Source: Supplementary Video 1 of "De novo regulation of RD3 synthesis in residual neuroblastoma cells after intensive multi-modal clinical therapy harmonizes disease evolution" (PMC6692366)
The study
The authors measure RD3 (Retinal Degeneration Protein 3) in neuroblastoma patient samples, cell lines and a mouse model, and change its level in cultured human cells to test effects on cell behaviour.

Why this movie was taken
It is part of a limiting dilution tumorosphere formation assay. Cells were plated in serum-free stem cell medium, stained with DiI (a fluorescent dye that labels cell membranes, shown in yellow; it does not report RD3), and imaged by time-lapse for 18 h. The four panels, by their labels, are: top left, parental SK-N-AS (human neuroblastoma line, MYCN not amplified); bottom left, SK-N-AS with RD3 silenced (down arrow); top right, SK-MSDAC, cells derived from metastatic sites in mice bearing SK-N-AS tumours; bottom right, SK-MSDAC with RD3 re-expressed (up arrow). The text once calls this last panel bottom left, apparently a slip. Frame interval and scale are not given, and no clock is printed.

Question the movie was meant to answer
Does changing the RD3 level alter how these cells arrange themselves in stem cell culture conditions, and how do the four panels differ?

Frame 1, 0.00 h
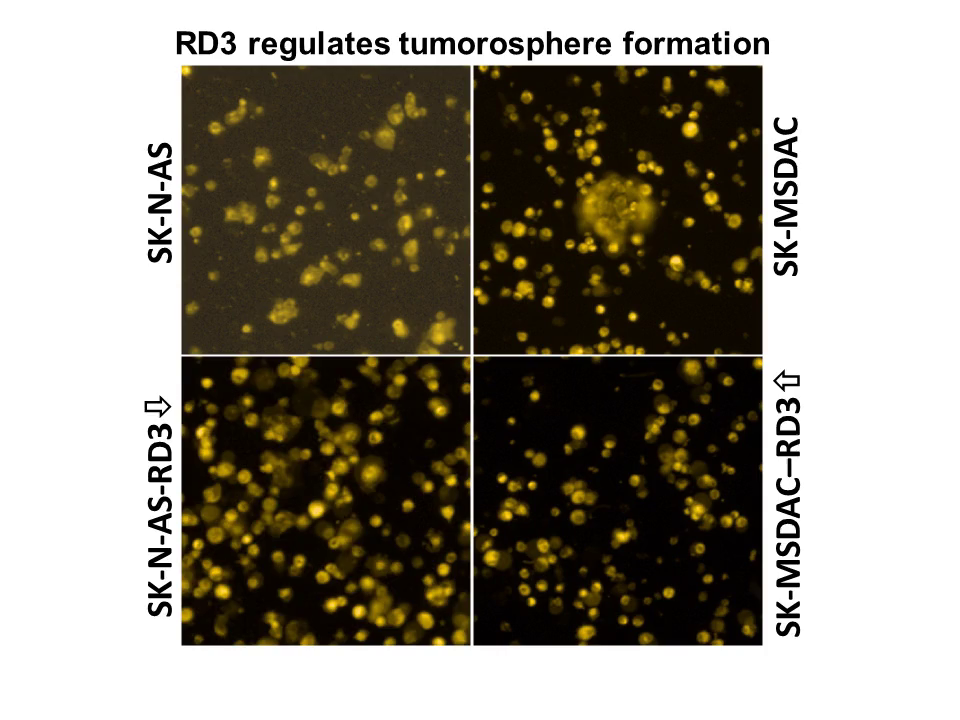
These human neuroblastoma cells have lost the serum proteins that normally help them attach and spread, so they must survive as loose cells or hold on to one another. In such cultures generally, cells with stem-like capacity can proliferate into tumorospheres, but cells can also simply collide and adhere, probably through cadherins and other surface adhesion molecules. Eighteen hours allows roughly one division at most, so rapid clustering here would mainly reflect movement and adhesion, not clonal growth. RD3 is best known for restraining guanylate cyclase in photoreceptors; how it would act in these cells is unclear. The experiment asks whether lowering it in the parental line, or restoring it in the metastatic derivative, changes their assembly.

The populations do not start alike. Parental SK-N-AS cells sit singly or in small, irregular clumps, whereas SK-MSDAC already has one large, rounded, multicellular sphere among mostly single cells. RD3-silenced cells are the most crowded, mainly round and separate with a few loose groups, and their differing focus suggests they lie at several depths. RD3-re-expressing SK-MSDAC cells are single or in small groups, with no large sphere. Crowding alone raises encounter rates, so each population is best judged against its own start.

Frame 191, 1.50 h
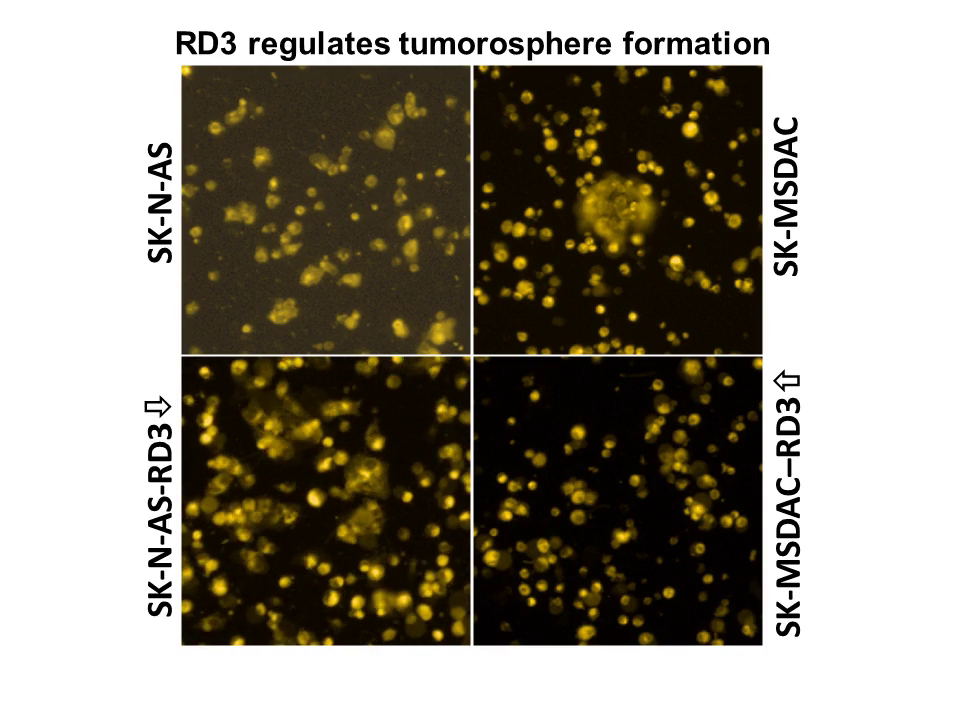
The RD3-silenced SK-N-AS cells are actively gathering, and they spread on the dish before they tighten. In mid-field, what is probably one cell fans out a broad, thin sheet about four cell diameters across that reaches its neighbours; the sheet then draws in and these cells end up in a compact clump. A second clump just below stretches and then rounds up, a larger group collects above and to the left, and fine strands run between neighbours. A ragged row forms beside the clumps and cell-free gaps widen, while many cells stay round and single. Lamellipodia probably make the contacts, adhesions hold them and actomyosin tension pulls the groups tighter, though the dye shows membranes, not those molecules. Existing cells regrouping explains this better than proliferation. Contrary to my emphasis on loose cells, some gain enough traction to spread without serum.

The other three populations show no detectable rearrangement; even their loose single cells hold position. Such complete stillness suggests that those panels may not be advancing yet, so it is not evidence that RD3 makes cells immobile. If the panels play in turn, the labelled hours may also understate the time elapsed in the silenced culture.

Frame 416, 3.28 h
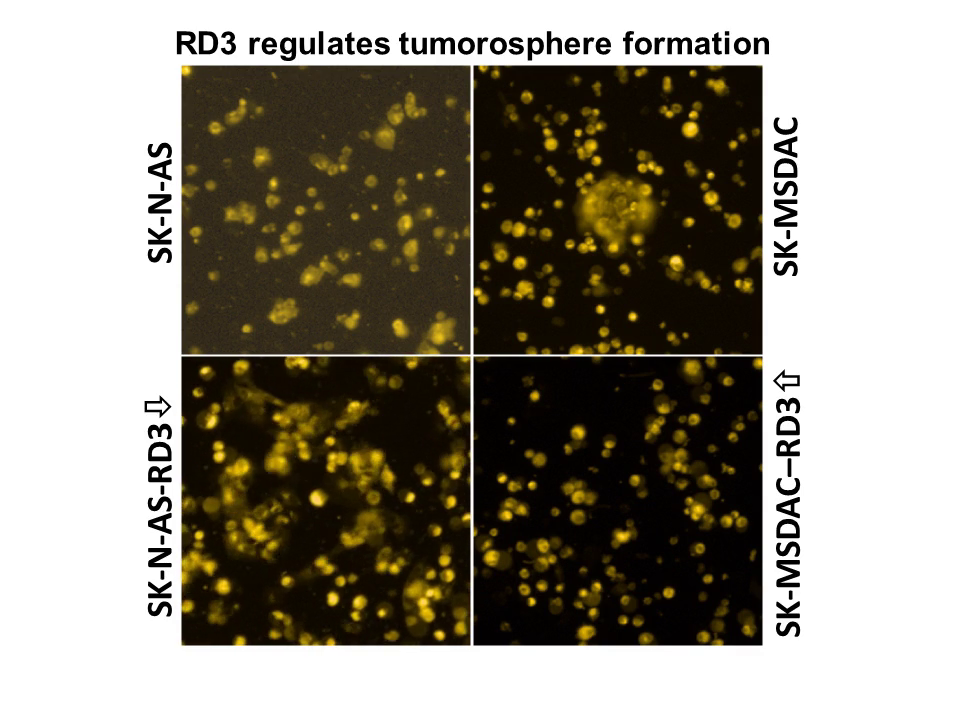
The RD3-silenced SK-N-AS cells keep remodelling their groups, and the assembly is not a one-way tightening. The ragged row gathers into a rounded cluster, and a new group collects near the lower right corner of the same culture. The upper group contracts into a knot of rounded cells but trails a thin, stretched sheet behind it, as if some cells still grip the substrate while their neighbours pull. That would fit adhesion between cells competing with attachment to the dish.

The two mid-field clumps that I called compact briefly touch, then separate. The upper one loosens into a ring of distinguishable cells and the lower one shrinks, so those early contacts were provisional. A bright single cell between the groups barely moves, so the regrouping reflects cell movement rather than field drift, and not every cell takes part.

The other three populations remain unchanged, so they still offer no comparison of RD3 levels.

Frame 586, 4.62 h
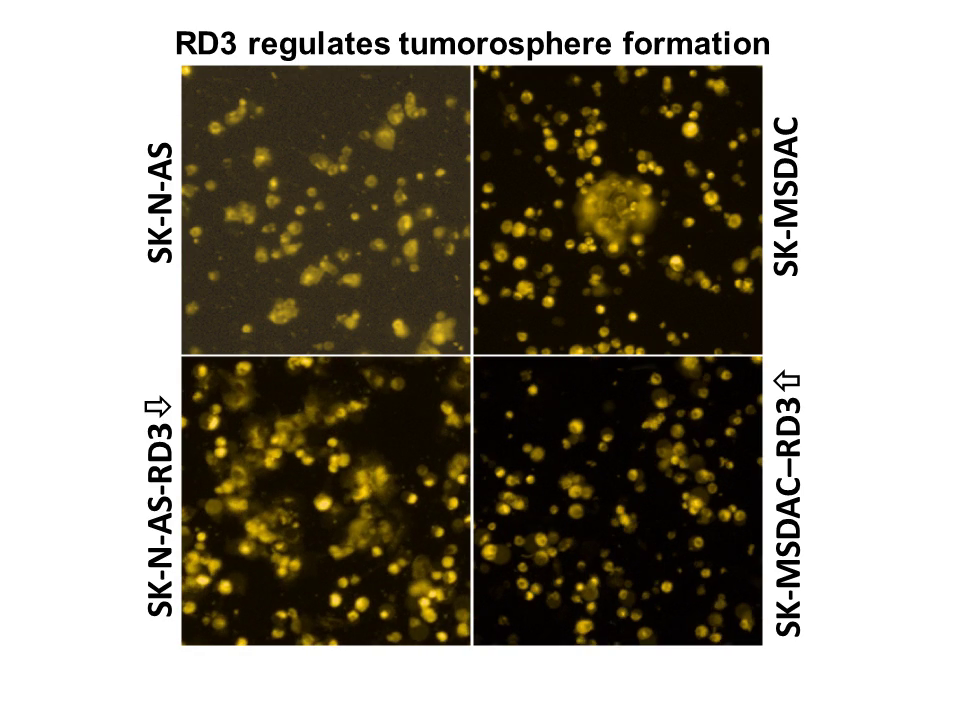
The RD3-silenced SK-N-AS cells still exchange contacts rather than building one sphere. In the upper group, the stretched sheet draws back, leaving first a fine strand to the knot and then a separate soft patch of cells. Tension probably pulled it free, with the strand resembling a retraction fibre. The knot itself spreads into an oblique chain of cells instead of rounding up. Farther down, the ring of distinguishable cells re-tightens into a compact clump and the shrunken cluster below it fills out, so their earlier loosening was reversible. The group near the lower right corner meanwhile loosens. Such exchange suits weak, renewable adhesions and persistent motility, not proliferation.

The RD3-re-expressing SK-MSDAC cells change only at the very end, when most shift slightly in the same direction, more likely field drift than migration. This supports staggered panel starts. The other two populations remain still, so no fair comparison of RD3 levels is possible yet.

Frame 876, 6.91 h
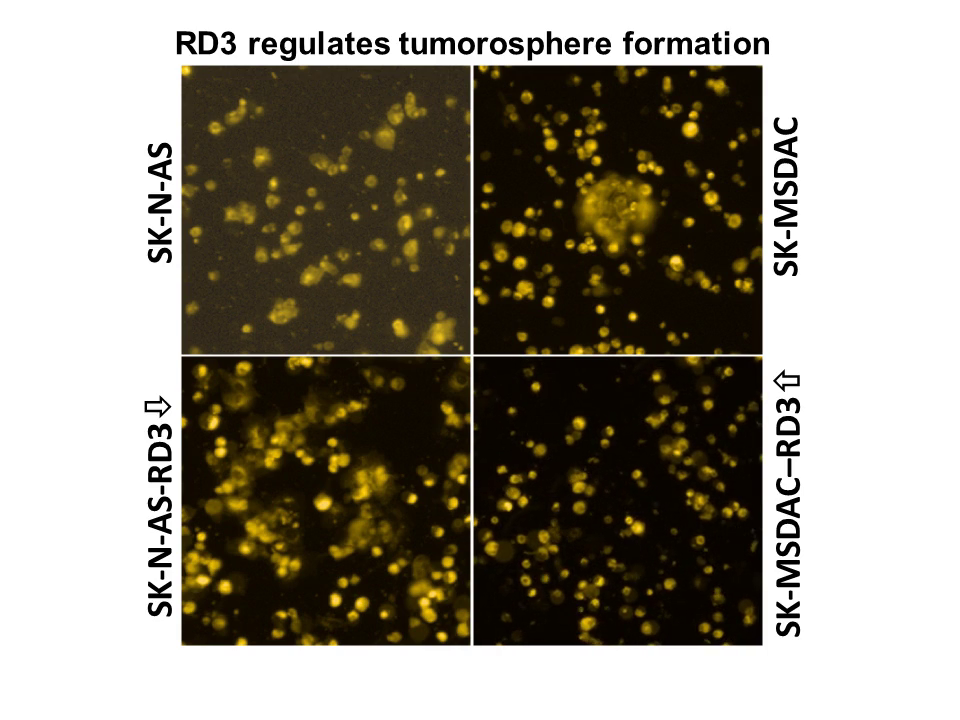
The RD3-re-expressing SK-MSDAC cells are now the active population, and they stay dispersed, exchanging contacts without assembling. The small cluster left of centre resolves into a loose column of round cells, and the group near the right edge opens into distinguishable cells. Across the culture, however, the number of separate cell bodies, their spacing and the diameter of round cells hardly change, so this is local reshuffling rather than a general separation. A few cells nevertheless crawl. Two dim, ragged cells leave a group below and to the left of the column one after the other; the first travels two to three cell diameters to lie under the column's lowest cell, the two later come together, and at least one ends back beside the group. Such cells must grip the dish, so lasting cell-cell adhesion seems scarcer here than motility. Early in the interval, the ragged, elongated clump near the centre contracts into one bright, compact body with small bright beads beside it, and faint fragments lie among the cells. This could be blebbing or apoptosis, but DiI cannot confirm death. No sphere forms.

The RD3-silenced culture has now stopped completely, which suggests its sequence has ended rather than that its cells have arrested, and supports panels playing in turn. The parental and SK-MSDAC panels remain still, so the missing sphere cannot yet be credited to RD3.

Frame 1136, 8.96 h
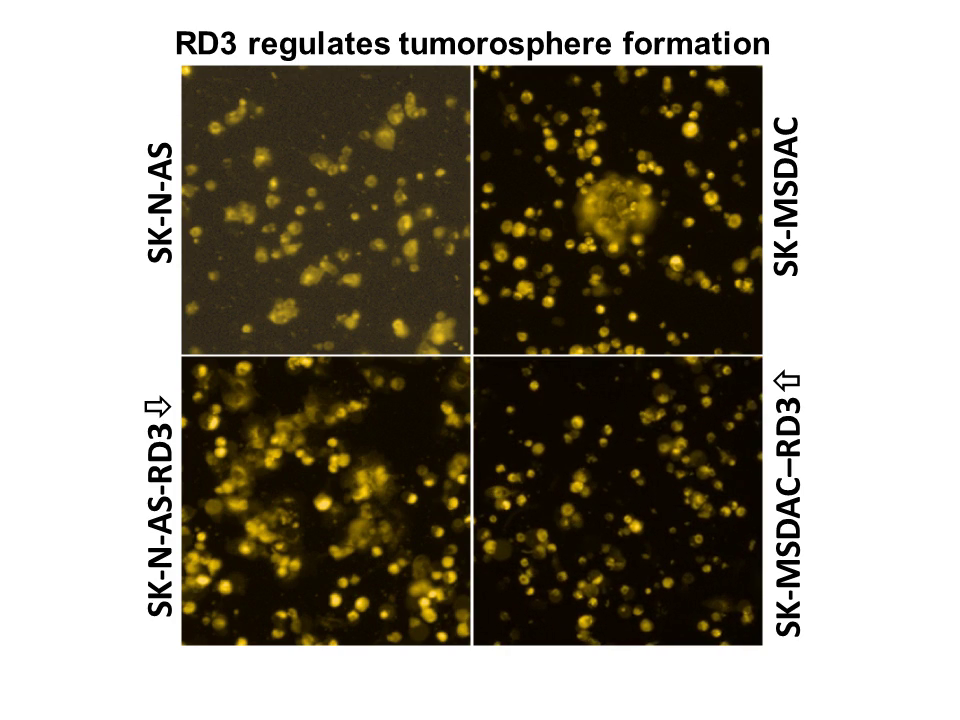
The RD3-re-expressing SK-MSDAC cells stay largely dispersed, yet one small group gains members. A dim, ragged cell beside the group below the column elongates, crawls up to a small bright cell, and midway through the interval both reach the column's lowest round cell. The three bunch together, and the round cell is pulled about one cell diameter away from the rest of the column. These cells can therefore still migrate, adhere and exert tension on one another, at least at short range.

Near the left edge, one round cell flattens steadily into a thin, spread cell and ends spindle-shaped with pointed ends, and a few cells and clumps on the right also become broader and ragged. This probably reflects protrusion and traction on the dish, so rounding is not irreversible. Blebbing or early death could also make an outline irregular, but steady flattening around a distinct centre suits spreading better.

Most other cells hold their places, and no group compacts into a sphere. The bright central body and its beads persist without obvious further fragmentation, leaving its possible apoptosis unresolved. The other three populations show no change, so the effect of RD3 still cannot be compared fairly.

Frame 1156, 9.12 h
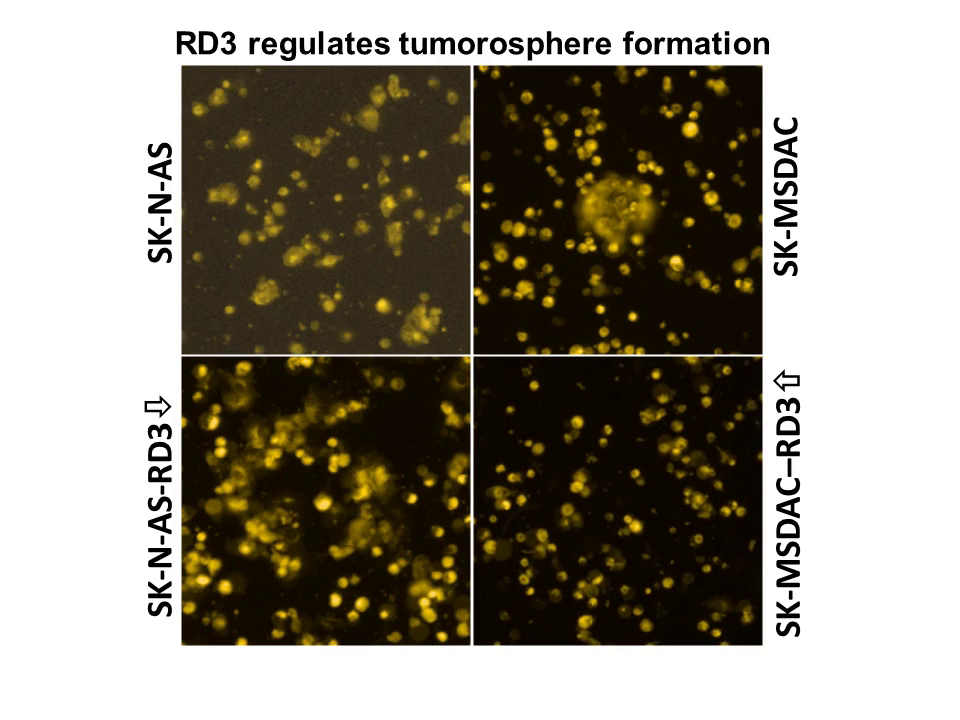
The parental SK-N-AS cells are now the active population, and they make small, local contact changes rather than joining across the culture. Almost every cell shifts by a similar amount in the same direction, so this common movement is field drift, not collective migration.

Beyond the drift, the loose group in the upper middle closes into a more continuous V-shaped cluster, and a small round cell now touches the column of cells near the right side. Nearby, one clump becomes more pointed, while a three-lobed clump lower down now appears as a round cell with small bodies beside it. Short-range adhesion and cortical tension probably reshape these groups, although focus may contribute. The large lower-right clump looks broader and more lobed, but drift brings its hidden edge into view, so growth cannot be inferred.

The other three populations stay still, strengthening the case that the panels play in turn; the labelled ten minutes may understate the parental cells' elapsed time.

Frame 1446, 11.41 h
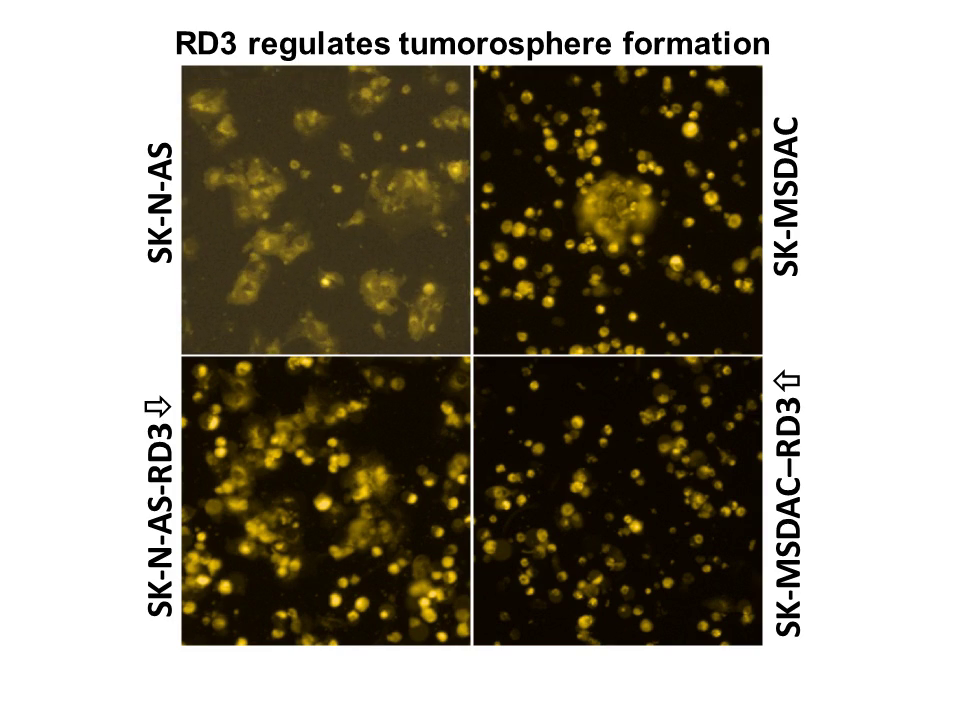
The parental SK-N-AS cells now attach, flatten and gather into broad islands, so my earlier picture of only small, local contact changes no longer holds. Single round cells become scarcer early on, while neighbouring clumps widen with ragged, angular edges. Two groups left of centre then merge into one large patch. On the right, a cluster pushes out a thin, faint sheet that later largely draws back, much like a lamellipodium advancing and retracting.

These contacts remain reversible: two lower-right groups join through a bridge and later part. The islands show dim, spread membranes and distinguishable cells, which suggests monolayer-like colonies gripping the dish rather than compact spheres. Probably traction on the substrate outcompetes cell-cell cohesion here. Coalescence and spreading explain most of the enlargement, although some division cannot be excluded.

The other three populations stay still. Parental cells therefore aggregate with RD3 unsilenced, so any RD3 effect would concern compaction or architecture, not the ability to cluster.

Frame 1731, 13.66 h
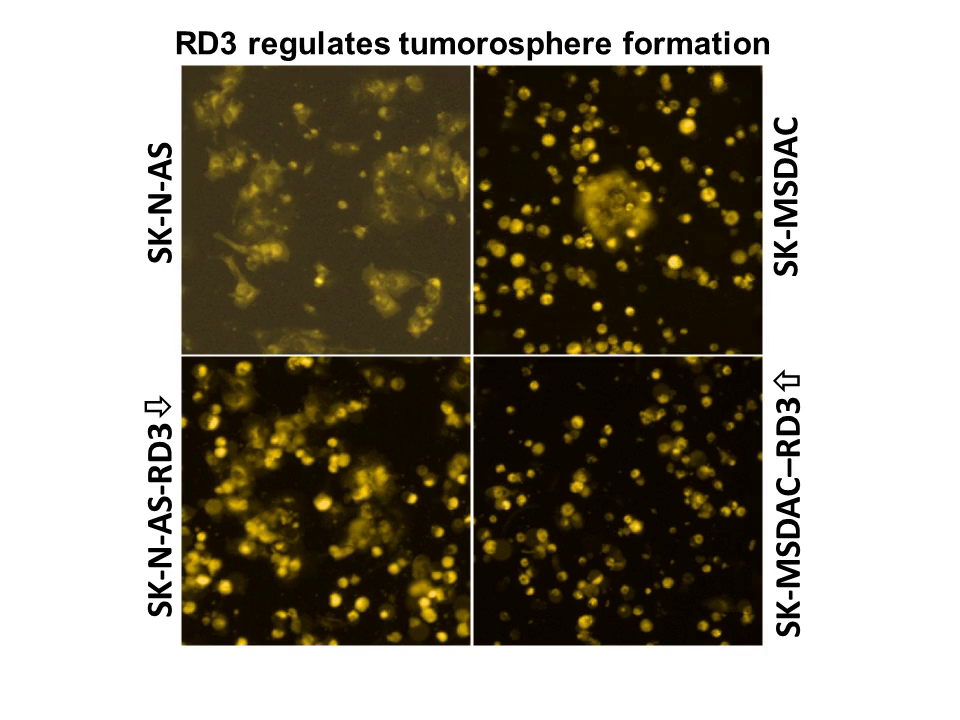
The parental SK-N-AS cells keep spreading and linking into thin, open colonies rather than rounding into spheres. Left of centre, the broad patch loosens as its cells flatten. In the clump below it, a cell at the tip extends a long process that touches a small spindle-shaped cell, lets go and touches it again. The tip cell then pulls clear as a spindle itself, swings toward a nearby bright pair, and is drawn back into the clump, which compacts. Cells thus leave and rejoin colonies, as expected when traction and cohesion are closely matched.

The two lower-right groups that had parted rejoin as an arch, but late on the join thins to a pointed tip and a fine strand. The large right-hand island extends to meet cells at the edge while its centre thins. At the end, two left-hand clumps bear long, slender processes. One holds a cell stretched out of its clump after touching the clump above; the other, club-ended and about three cell diameters long, projects within about three successive images. These could be neurite-like, plausible for neural-crest-derived cells, but stretched, migrating cells fit at least the first better.

SK-MSDAC changes only at the end: most cells and the sphere shift slightly together, so this is drift, and its sequence has probably just begun. The sphere remains intact. Both RD3-altered cultures stay still.

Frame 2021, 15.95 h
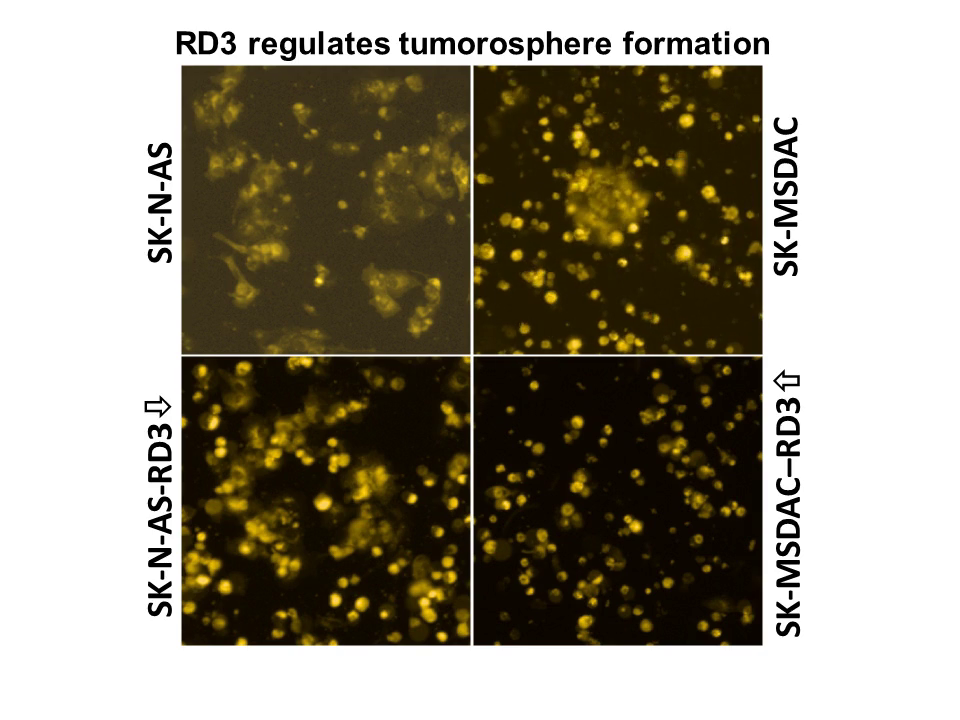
The SK-MSDAC cells are now the active population, and they move and remodel their existing sphere rather than building a new one. The sphere survives as one cohesive body and widens by only about 5%, so growth cannot be claimed. It creeps nearly one cell diameter relative to the single cells around it, and its left edge closes on neighbours that hold their places. Early on its interior dims relative to the rim, leaving a ring; it then fills again with a grainy mass of distinguishable cells, with a more lobed edge and bright round cells at the rim. Neighbouring cells stay about equally sharp, so a change of focus is an unlikely cause; cells shifting inside the ball, or the ball tilting, fits better, and a centre that refills is not a steadily dying core.

About a third of the way through, a slender process some two cell diameters long appears at the sphere's upper edge. It persists, leaning toward a nearby row of single cells, and may be a cell or protrusion gripping the dish.

Most surrounding cells stay round and single. A few near the upper left become a dim, ragged patch, and a small group right of the sphere turns elongated, consistent with local spreading or contact. The parental culture has stopped, its sequence apparently over, and both RD3-altered cultures stay still. Because the sphere predates filming, its presence shows persistence, not how it formed.

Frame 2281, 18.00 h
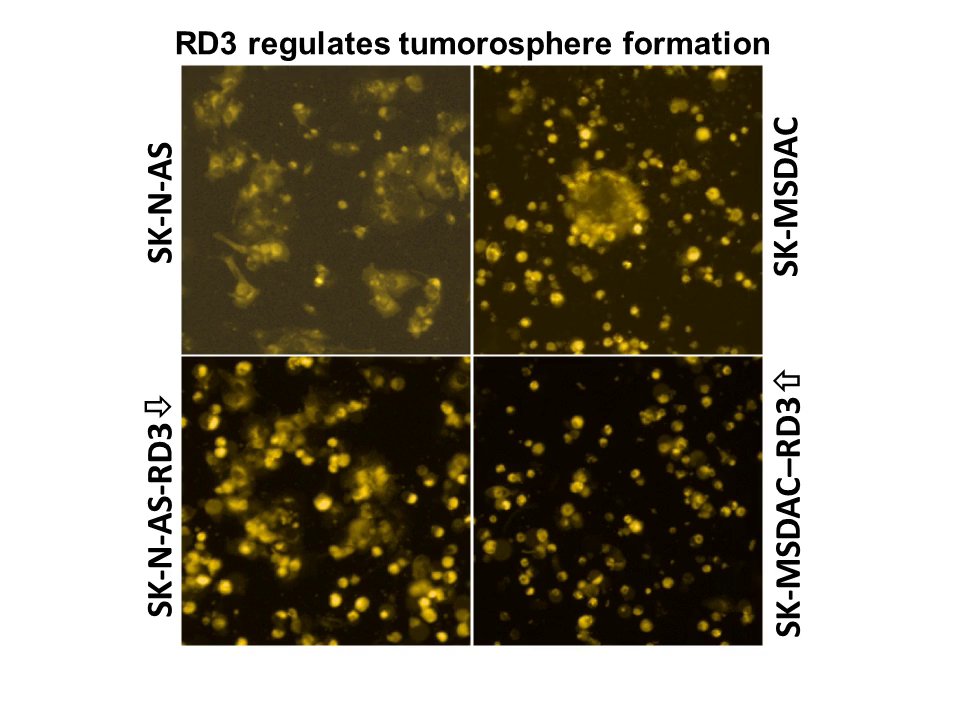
The SK-MSDAC sphere holds together while its cells reorganise, mostly toward the rim. The grainy mass gradually gains a dimmer, smoother interior bordered by brighter cells, the centre falling from nearly nine-tenths to about six-tenths of the rim's brightness. The centre dimmed and refilled earlier too, and the neighbours stay about equally sharp, so cells rearranging or the ball tilting explains this better than lost focus or a steadily dying core; one view from above cannot show a hollow. The sphere's width barely changes, but it has crept about half a cell diameter further toward its left-hand neighbours. Its margin now meets cells at the lower left that stood apart when its sequence began and have hardly moved, so contact comes largely from the sphere reaching them; whether they integrate is not shown. The slender process at its upper edge persists, and most other neighbours stay single.

The other three cultures stay still. Across their own sequences, parental cells formed flat, open colonies, RD3-silenced cells spread briefly and made looser, reversible clumps, and RD3-re-expressing SK-MSDAC cells stayed mostly dispersed, with a few crawling, joining or flattening. This agrees with RD3 opposing sphere-like cohesion, most clearly in the metastatic derivative. However, the only large sphere predated filming, silencing produced none comparable, and starting densities differed, so causation and clonal growth remain unproven.

